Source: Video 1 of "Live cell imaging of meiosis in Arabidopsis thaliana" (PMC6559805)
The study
The authors set up live confocal imaging of male meiocytes inside intact anthers of isolated Arabidopsis flower buds, kept on culture medium under water at 21°C, and use fluorescent reporters to follow cells through meiosis.

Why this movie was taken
It is part of the characterisation of the REC8 reporter and of how sensitive the imaging is. REC8 is the meiosis-specific kleisin subunit of cohesin, the complex that holds sister chromatids together. The plant carries PROREC8:REC8:GFP, a functional fusion that restores fertility to rec8 mutants; there is no mutant or drug comparison here. Single panel, one channel: REC8:GFP in white, with no microtubule marker shown. The view holds five male meiocytes, at metaphase I at the start. The printed clock runs from 0 to 1190 s (about 20 min); the frame interval is not stated. Scale bar 10 µm. The caption indicates that the sequence is replayed with white arrowheads added, so the clock may restart within the file.

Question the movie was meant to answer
Where is REC8:GFP signal found in male meiocytes during the first meiotic division, and does its amount or position change over time?

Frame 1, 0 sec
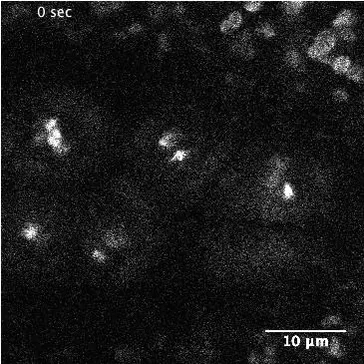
Each meiocyte is in metaphase I, with its chromosomes condensed into bivalents. In each bivalent, crossovers join the homologs, and REC8-cohesin along the sister arms keeps those links from slipping apart while the spindle pulls homologous centromeres toward opposite poles. In other work, once all bivalents are under tension, the APC/C frees separase, which cuts REC8 on the arms. Shugoshin and PP2A shield centromeric REC8, so sisters stay paired until meiosis II. The movie asks when and where the reporter falls during this step, and whether a small centromeric pool can still be detected.

At present, arm cohesion appears largely intact: REC8:GFP is concentrated in compact chromosome masses in five meiocytes, against a faint haze that may be unbound protein in the cytoplasm. One cell shows an elongated cluster about 5 µm long, probably several bivalents seen side-on at the metaphase plate. The others show one or two smaller clumps, some sharp and some blurred, as expected if the optical section catches only some bivalents. Paired clumps therefore need not mean that homologs have separated. The rounded bodies in the surrounding anther tissue are probably autofluorescent plastids, since REC8 is meiosis-specific. Spindles are unlabelled, so chromosome behaviour must reveal anaphase onset.

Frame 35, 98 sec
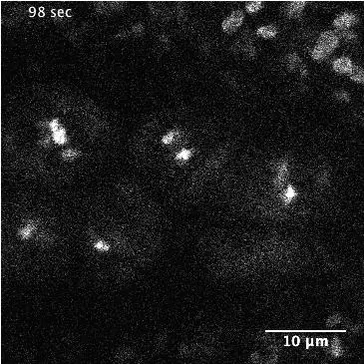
Arm cohesion is still holding in all five meiocytes: REC8:GFP stays concentrated on the chromosomes, with no shared drop that would suggest separase has been released. The bivalents are not still, however. In the cell with the elongated cluster, a dimmer piece at one end gradually draws away by about 1 µm, opening a gap. It moves roughly along the cluster's length, with no matching piece leaving the other way, so a bivalent shifting within the plate, or tilting out of focus, explains this better than homologs separating.

In the meiocyte below it, the small clump moves about 1 µm and brightens while its blurred neighbour fades. Its edge-side neighbour dims slightly. Such opposite changes fit chromosomes moving through the thin optical section better than REC8 being made or cleaved. The paired clumps in the central cell stay roughly 2.5–3 µm apart, supporting the earlier caution. Spindle forces are probably jostling bivalents that remain linked, though slight tissue drift may contribute.

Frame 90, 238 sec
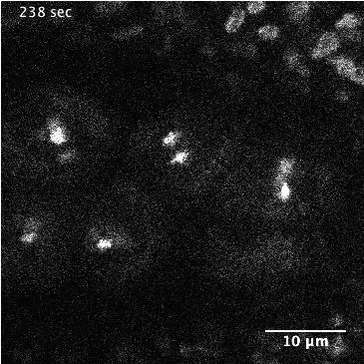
Cohesion still holds in all five meiocytes, so separase has probably not yet been released. REC8:GFP remains concentrated on the chromosomes after another 140 s, with no shared fall. That persistence also suggests bleaching is modest, which will help in judging any later loss.

The bivalents keep shifting gradually. The central cell's two clumps stay about 2.5-2.7 µm apart while the line joining them turns by roughly 10-15°, as expected if bivalents, or the whole plate, reorient within the spindle. In the elongated-cluster cell, the outlying piece has stopped moving away and stays nearly 3 µm from the main mass, which weakens the case for homolog separation there.

In the right-hand meiocyte, the dimmer chromosome mass brightens steadily while its partner stays bright, and their centres move only slightly farther apart. It is probably turning into the optical section rather than gaining cohesin. In the edge cell, a small sharp spot emerges beside a fainter patch, probably for the same reason.

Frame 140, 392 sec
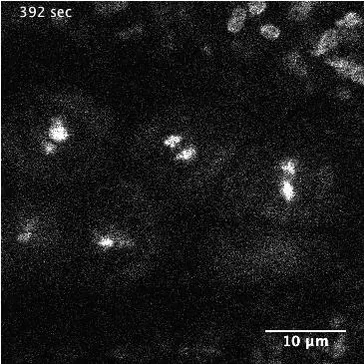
All five meiocytes remain in metaphase I: REC8:GFP stays on the chromosomes with no shared fall, so separase is probably still held in check and arm cohesion still links the bivalents.

In the central cell, the line joining the two clumps swings back by almost 20°, undoing its earlier turn, while they stay about 2.0-2.5 µm apart. Nearby plastids shift by only about 0.2 µm, so the chromosomes, or the whole plate, are probably rocking within the cell rather than drifting with the tissue. In the elongated-cluster cell, the outlying piece dims, swings across to the other side of the main mass and brightens again, ending closer, at about 2.3 µm. This could be one bivalent moving back toward the plate or two passing through focus in turn; neither resembles homologs separating for good.

In the meiocyte below it, a dim chromosome mass emerges beside the bright clump. Its return supports the idea that the earlier fading was movement out of focus, not cleavage. The edge cell alone becomes dimmer, probably for the same reason.

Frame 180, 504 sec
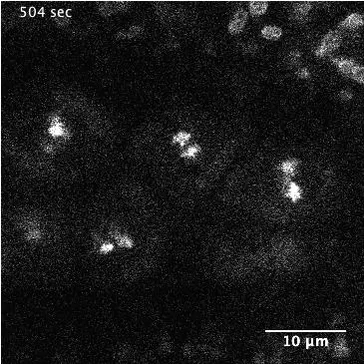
Homologs are still linked in all five meiocytes. REC8:GFP stays on the chromosomes, and no cell shows the sustained parting of two masses that cleavage of arm cohesin should allow. In the central cell, the clumps come slightly closer, from about 2.3 to 2.0 µm, while their axis turns roughly 13°, reversing its last swing. Such rocking without separation fits a plate or spindle shifting under balanced forces.

In the lower-left meiocyte, the dim mass brightens gradually beside a clump that stays bright, with their centres still about 2.4 µm apart. Bivalents are probably moving into the optical section, since new cohesin loading is unlikely at metaphase. The outlying piece in the elongated-cluster cell fades by about half while the main mass persists, and the edge cell blurs. These local losses probably also reflect focus, because separase activation should affect all chromosomes within a cell. In the right-hand cell, one clump shifts sideways by under 1 µm, so the pair becomes oblique but hardly wider.

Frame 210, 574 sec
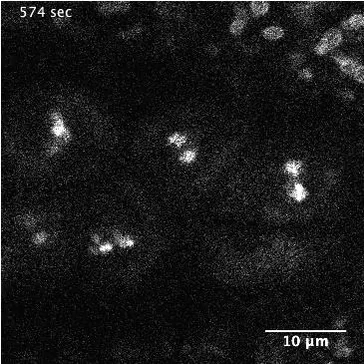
Arm cohesion still holds the homologs together. REC8:GFP stays on the chromosomes in all five meiocytes, and the two cells that had lost signal regain some. In the edge cell, the blurred patch resolves into a compact spot with a fainter partner about 2.7 µm away. In the elongated-cluster cell, the main mass lengthens and a faint piece returns at its far end, restoring a span of about 4-5 µm. Cleaved REC8 would not be replaced this quickly at metaphase, so these recoveries support the view that the earlier losses were bivalents leaving the optical section.

In the central cell, the clumps move gradually apart from about 2.0 to 2.4 µm, but their axis has stopped turning. This widening only returns them to their earlier spacing, so it probably reflects bivalents shifting under balanced spindle forces rather than anaphase. The right-hand pair stays about 3 µm apart while moving together by about 0.5 µm, partly with the tissue. The lower-left cell gains another dim piece, probably one more bivalent entering focus.

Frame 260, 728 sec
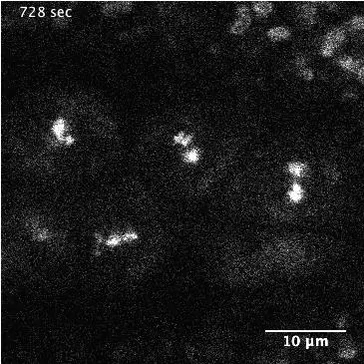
All five meiocytes are still in metaphase I after 12 min: REC8:GFP stays on the chromosomes with no shared fall, so separase has probably not yet been released.

In the lower-left meiocyte, a third chromosome piece brightens between the two bright masses, which themselves come only slightly closer, from about 2.8 to 2.5 µm. By about 660 s they form a nearly continuous bar about 4 µm long, with a dimmer piece still at one end. Bivalents are probably lining up in a plate seen side-on, though a tilt of the plate into the optical section could look similar. Either way, there is no anaphase parting.

In the elongated-cluster cell, the faint far piece fades while a small spot sharpens beside the main mass, as if different bivalents were passing through focus. The right-hand pair turns by roughly 15° but stays about 3 µm apart. The central pair also keeps its spacing, and its sideways shift matches that of nearby plastids, so it is mostly tissue drift. The edge cell blurs again, alone.

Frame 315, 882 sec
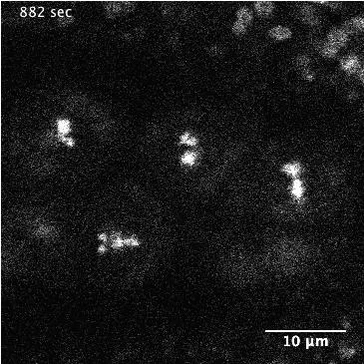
Arm cohesion still holds the homologs together at nearly 15 min: REC8:GFP stays on the chromosomes in the four meiocytes in focus, while the edge cell blurs further, so its state cannot be judged.

The lower-left meiocyte changes most. At one end of its bar, two dim pieces brighten gradually into sharp spots about 1.5 µm apart, lying across the bar rather than along it. If the bar is a plate seen side-on, they could be the two homolog sides of one bivalent pulled toward opposite poles but still linked, or two bivalents entering focus. They were already as far apart when faint, so they resolve without parting, which argues against anaphase.

In the central cell, the axis through the clumps turns steadily by another 25° or so, at about 2.2-2.3 µm spacing. The right-hand pair turns by nearly 20° and draws closer, from about 3.0 to 2.6 µm. Probably bivalents are still shifting under balanced spindle forces.

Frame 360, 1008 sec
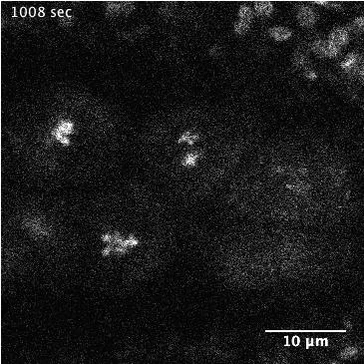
Anaphase I begins in the right-hand meiocyte: its arm cohesin is being removed, as expected when the APC/C frees separase, and its homologs start to part. Both chromosome masses begin to dim at about 938-952 s, have lost roughly half their REC8:GFP by 980 s, and are almost gone at 1008 s, so most is lost within about a minute after some 15 min of stability. Haze in that cell rises at the same time, probably because cleaved, GFP-tagged fragments are released into the cytoplasm. By 994-1008 s each mass resolves into two faint specks, about 3.2 and 2.4 µm apart, lying across the line that joined the masses. The masses were therefore probably neighbouring bivalents in one plate, and the specks are probably centromeric REC8 on their parting homologs. This ordered split, beside plastids that stay sharp, argues against simple loss of focus, and bleaching would not single out one cell.

The central cell's clumps, now about 2.7 µm apart, have lost nearly half their signal, so it appears to be following. The lower-left cell dims only slightly, and the upper-left one stays bright, suggesting that each meiocyte triggers cleavage slightly out of step.

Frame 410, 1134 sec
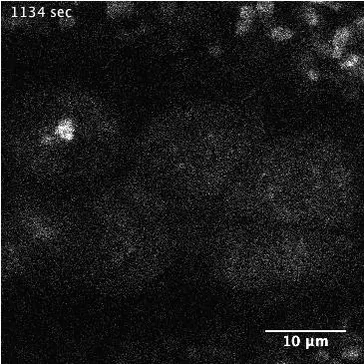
In the right-hand meiocyte, homologs are moving apart on faint residual REC8. Its four specks travel as two pairs in opposite directions, and the gap across the division axis widens from about 2.8 to 6 µm by 1134 s, roughly 1.5 µm per minute, while plastids shift only about 0.2 µm. This is anaphase I movement. The specks are probably centromeric REC8 that escaped separase, as expected from shugoshin-PP2A protection (PMC4536785); each would mark a homolog whose sister chromatids remain joined.

The central cell has lost nearly all its chromosomal REC8 by about 1050 s, and the lower-left cell fades from about 1022 s to barely detectable by 1078-1092 s, while haze rises modestly in both. Each also splits as it fades. The central cell's two masses give four specks, about 2.8 µm apart across the plate at 1064 s and wider later. The two spots at the end of the lower-left plate part from about 1.7 to 4 µm by 1092 s, so they were probably the linked homologs of one bivalent. These specks then sink toward noise.

The upper-left cell stays bright, a useful internal control against bleaching or a shared focus shift. Its neighbours fire in order, right, central, then lower-left, so each probably satisfies its own checkpoint, although closely timed cues across the anther are possible. The edge cell remains unreadable.

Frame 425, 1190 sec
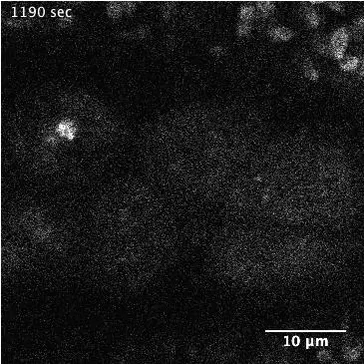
A small REC8 pool stays with the separating homologs in the right-hand meiocyte as anaphase I proceeds. The two specks nearest the central cell, about 2.5 µm apart, keep moving that way by another 1 µm or so while the plastids barely move. On the opposite side, one partner remains faintly detectable and the gap to it widens from about 5.7 to perhaps 7 µm; the other partner sinks into noise. Opposed movement is what poleward travel of homologs should give, although the spindle itself is unlabelled. In other work, shugoshin-PP2A keeps centromeric REC8 dephosphorylated and resistant to cleavage (PMC4536785), so these specks are probably centromeres whose sister chromatids remain joined for meiosis II. Their dimming could reflect loss of focus or of protein; the movie cannot tell which.

In the central and lower-left cells, no bright masses return, supporting cleavage over a brief loss of focus. The upper-left cell keeps its compact REC8 mass through 1190 s, so it has probably not yet entered anaphase I. The edge cell stays too blurred to judge.

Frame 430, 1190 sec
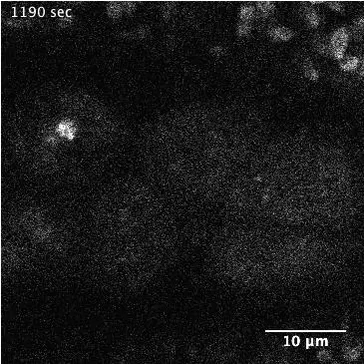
The meiocytes show no new behaviour here, because the clock stays at 1190 s and even the noise pattern repeats: this is a held image, so no biological time has passed. The two faint specks in the right-hand meiocyte therefore gain no support from still being present; their reading as protected centromeric REC8 rests on having moved steadily away from a matching pair in the earlier frames.

The state the movie stops on is still informative. The upper-left meiocyte keeps a compact REC8:GFP mass, so its arm cohesion is probably still intact. The central and lower-left cells hold little but diffuse haze, and the right-hand cell haze plus its few specks, as expected after separase has cleaved most REC8. Having both states in one anther supports cell-by-cell timing of anaphase I onset over bleaching. Whether the upper-left cell fires next, and whether the residual specks persist to meiosis II, lies beyond this recording.

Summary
REC8-cohesin along sister arms, acting with crossovers, holds homologs together as bivalents while the spindle pulls their centromeres apart. In other work, the APC/C frees separase once bivalents are under tension. Separase then cleaves arm REC8, while shugoshin-PP2A protects REC8 at centromeres until meiosis II (PMC2994640, PMC4536785). Arabidopsis separase mutants keep REC8 on their chromosomes into meiosis II (PMC3084865).

From 0 to about 938 s, REC8:GFP stayed on compact chromosomes that shifted and rocked without parting for good, as expected of linked bivalents under balanced forces. Uneven fading and recovery probably reflected bivalents crossing the optical section. Chromosomal REC8 then fell steeply, cell by cell: in the right-hand meiocyte at about 938-1008 s, the central one at about 980-1050 s and the lower-left one at about 1022-1092 s. Diffuse haze rose in these cells, probably from dispersing cleaved fragments. As each mass faded it split, and faint residual specks moved apart, most clearly in the right-hand cell, where the gap grew from about 2.8 µm at 1008 s to 6 µm at 1134 s. This is homolog separation in anaphase I. The upper-left meiocyte kept its REC8 mass at 1190 s, and the edge cell became unreadable. Separase activity was inferred.

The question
The movie largely answers this. REC8:GFP is concentrated on metaphase I chromosomes (0, 392 and 728 s), then mostly lost within about a minute per cell, leaving diffuse signal (1008-1134 s). The upper-left meiocyte, still bright at 1190 s, argues against bleaching or a general focus shift, and the timing fits cleavage at anaphase I onset.

A small pool remains on the separating chromosomes. In the right-hand cell, four specks move as two pairs in opposite directions from about 1008 s, and two are still visible at 1190 s, about 4 µm from the former masses. The arrowheads in the replay mark these same specks. Their position and movement fit protected centromeric REC8 carried toward the poles, although no centromere, chromatin or spindle marker confirms this. The central and lower-left cells show similar but shorter-lived splits. In fixed Arabidopsis meiocytes, REC8 was barely detectable by immunostaining from anaphase I to metaphase II (PMC3084865), which fits such a small pool.

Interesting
1. Neighbouring meiocytes lose REC8 tens of seconds apart, while another holds it beyond 1190 s. Each may satisfy its own checkpoint, although shared cues could set the rough timing. I am confident of the stagger, but not of its cause. Imaging more anthers with spindle and kinetochore markers, including checkpoint mutants, would test this.

2. Haze persists in the right-hand cell for about 3 min after REC8 loss. GFP-tagged fragments may be degraded slowly, or intact REC8 may have been released. I am moderately sure the haze rose, but unsure which form it is. Immunoblots of staged anthers, a cleavage-resistant REC8 and proteasome inhibition would help.

3. The axis joining the central cell's clumps rocks back and forth by nearly 20° until about 500 s, then turns roughly 30° between 574 and 882 s, and the homologs later split roughly across it. The clumps were therefore probably neighbouring bivalents in one plate, and the plate may reorient before anaphase, which could affect where the division plane forms. I am moderately sure of the turning, but bivalents passing through focus could mimic part of it. Three-dimensional imaging with tubulin and chromatin markers would distinguish these.

